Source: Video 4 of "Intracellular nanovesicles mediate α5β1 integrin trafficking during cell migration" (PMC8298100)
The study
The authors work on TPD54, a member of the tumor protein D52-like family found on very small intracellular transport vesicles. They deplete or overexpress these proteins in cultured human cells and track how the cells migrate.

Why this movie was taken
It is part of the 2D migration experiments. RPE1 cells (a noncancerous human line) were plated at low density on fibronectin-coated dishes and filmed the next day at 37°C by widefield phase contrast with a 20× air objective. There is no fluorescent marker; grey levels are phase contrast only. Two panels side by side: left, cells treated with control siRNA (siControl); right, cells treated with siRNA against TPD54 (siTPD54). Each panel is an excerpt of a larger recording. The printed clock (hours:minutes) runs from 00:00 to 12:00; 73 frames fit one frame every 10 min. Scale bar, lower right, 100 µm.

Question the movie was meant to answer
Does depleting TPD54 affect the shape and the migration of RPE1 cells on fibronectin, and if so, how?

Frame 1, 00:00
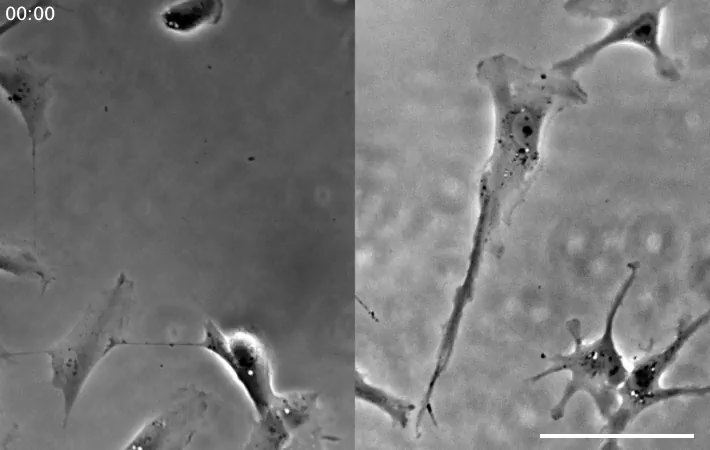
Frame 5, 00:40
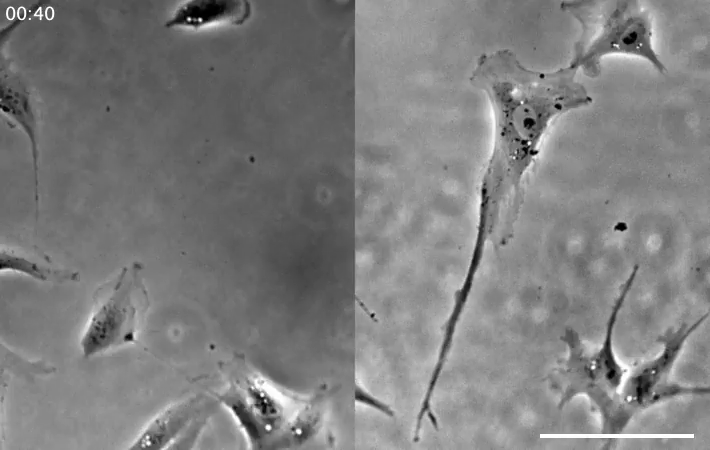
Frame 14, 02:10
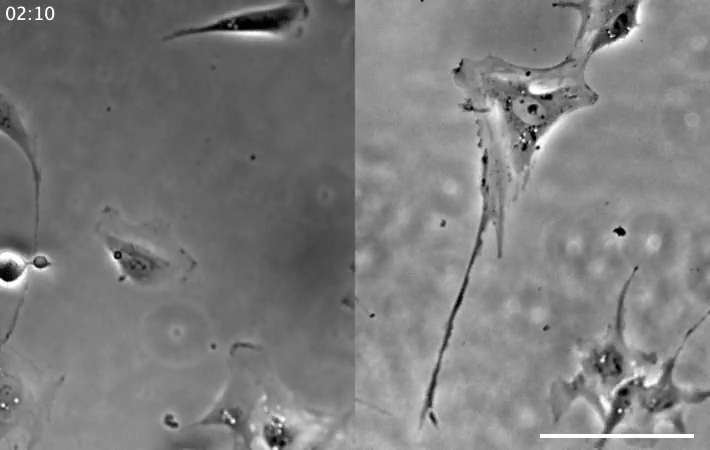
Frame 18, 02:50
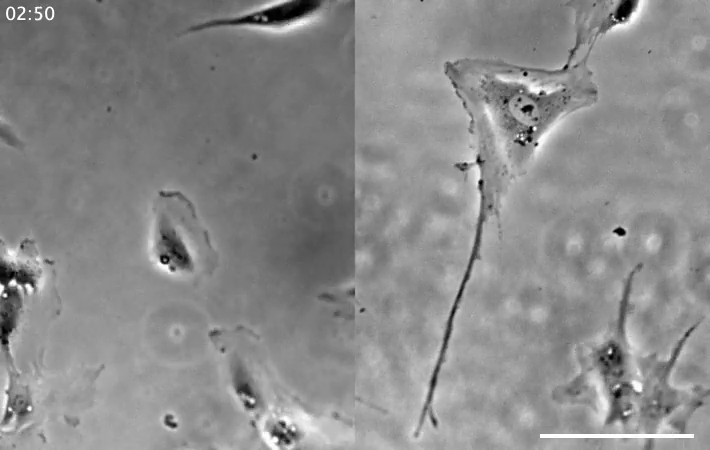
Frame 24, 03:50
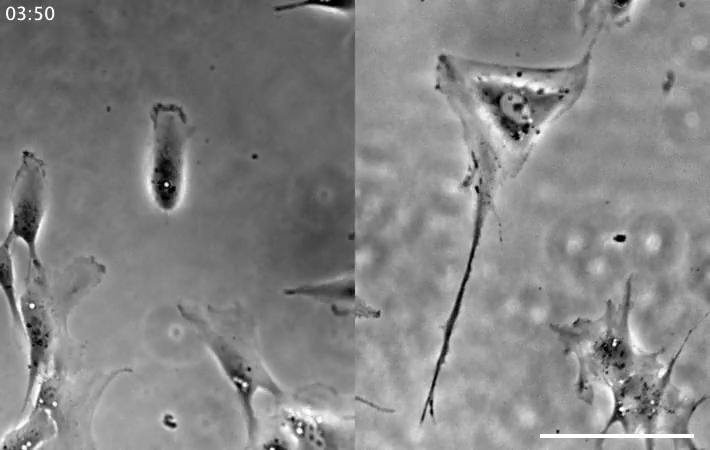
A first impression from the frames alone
The tethered depleted cell swings around its tail anchor instead of pulling away from it. Frames: the nucleus travels mostly sideways (roughly 50 µm) and ends almost in line with the fixed tail end. Its distance from that end stays near 200-215 µm by eye, which varies little more than my reading error. The notes counted this as slow net migration. Inference: the tail acts as a nearly inextensible tether that permits tangential but not radial movement, so the cell may generate useful traction and have it turned into an arc. A speed measurement alone would miss this constraint. Alternative: the cell simply prefers a sideways direction, because its organelles and front also turn that way.

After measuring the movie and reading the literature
Stuck cell creeps sideways; tail tether not shown
One TPD54-depleted cell with a long stuck tail does move its nucleus sideways at a nearly constant distance from the tail end, but its path is no more an arc than a straight line, its tail turns far less than its nucleus, and nothing changes when the tail comes away, so the tail has not been shown to steer it.

What counts against my reading comes first. In this movie 2 of 2 measurable tailed depleted cells move mainly across the line to their tail end, and 0 of 2 tailed control cells do. My earlier neighbour measurement, which said the opposite, was contaminated by halo pixels and is withdrawn. The windows last 40-80 minutes outside the central cell, were picked by eye, and use granules, so this is a hint. No force was measured and no tail was cut.

The observation is largely real for the 1 central cell. Over frames 1-58 its nucleus moved 56 µm while staying 194-208 µm from the fixed fork. Debris wanders only a few µm. But the first 1.5 hours were 12.8 µm straight outward; sideways motion came after.

An inextensible tether is still not supported in that cell. The shaft turned 5.9° while the nucleus turned 16.2°, and it bowed; this argues against a rigid radius, not against all tension. A straight line fits frames 10-58 at least as well as an arc about the anchor. The sweep is so small that arc and line differ by a few µm, and about one in six random straight headings would look as constant. At frames 61-63 the tail thread parted from the cell, a natural release, 1 event. Radial speed was 3.5 µm/h before and 3.3 after, then negative. The broad base stayed attached, so the cell was not fully freed.

The simpler account is a sideways front. The leading lamella lies at the upper left from frame 1 and runs left ahead of the nucleus. An upper-right attachment lets go around frames 33-37, but sideways speed rises gradually, so it is only a possible contributor. Protrusion-aligned migration is established in RPE1 cells, and long unretracted tails on fibronectin are known from CD82-expressing cells. That the front causes the direction here is inference.

The paper says depleted cells behave as if stuck. Figures 8, S2 and S3 plot slower migration with similar turning, and Figure 10 shows slower α5 integrin recycling. None relates motion to a tail. Video 5 cannot test it.

A soft outward limit from the tail and base is not excluded. What remains new is only that possibility, resting on two depleted and two control cells; many tailed cells and tail cutting would be needed.

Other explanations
1. Nearly inextensible tether turning motion into an arc (first reader): about 12%. For: radius +/-4% in the central cell; fixed fork; the depleted neighbour also moves mainly tangentially about its held tip while 2 of 2 control cells lengthen radially. Against: 12.8 µm outward extension first; straight path fits at least as well; shaft turns much less than nucleus; no change at release; the neighbour still gained 4-9 µm radially on about 50-65 µm.

2. Soft restraint: the tail plus the adherent base limits outward movement without setting direction: about 25%. For: radial speed falls from 9.5 and 4.8 µm/h to about zero after frame 13; depleted/control contrast, n=2 versus 2. Against: no change in radial speed at release; a sideways front alone predicts the same. Not excluded.

3. Drift or tracking artefact for the 56 µm shift: under 2%.

4. The neighbour steers the cell: about 1%. It touches the tail only around frames 45-46, long after sideways motion began; it may have helped the tail part (inferred).

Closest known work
PMC8298100 (source, passages and figures opened): same cells; stuck, slower, several lamellipodia; no tail geometry.

PMC3522597 (passages opened), nearest for the tail: CD82-expressing Du145 cells on fibronectin keep elongated tails through failed rear retraction. Same: long unretracted tail. Differs: protein, cell type, lamellipodia lost; no motion about an anchor in the passages read.

PMC8963884 (passages opened), nearest for direction: RPE1 protrusive activity aligns with movement. Same line; untethered cells.

PMC9166830 (passages opened): review restating the migration and integrin-recycling link.

PMC6863396 and PMC3808352 (abstracts only): rear and uropod retraction.

Left as new: only the unproven, 2-versus-2 hint that tail-held depleted cells move tangentially and control cells radially. Searches for pivoting or tethered arc motion gave no direct match; limited abstract search.

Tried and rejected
Withdrawn after recheck: my first neighbour measurement gave mainly radial motion, 54 to 66 µm in frames 47-51. Its threshold also counted bright halo pixels (42-261 pixels). Following identified granules reverses it to mainly tangential, which is against my reading.

Also weakened: a jump in sideways speed at the upper-right release; 1 h windows show a gradual rise.

Other failures: phase-correlation drift lost lock in several windows; debris used. Free circle fit degenerate. Pivot search for frames 10-58 put the best centre at (545,-270), above the cell; weak because the path is nearly straight. Automatic granule picking failed for the upper control cell (halo peaks); positions read from the gridded sheet, so about 2-3 px error. The upper-right depleted cell is attached to the central cell, not to a fixed tip, and leaves the frame: not scored.

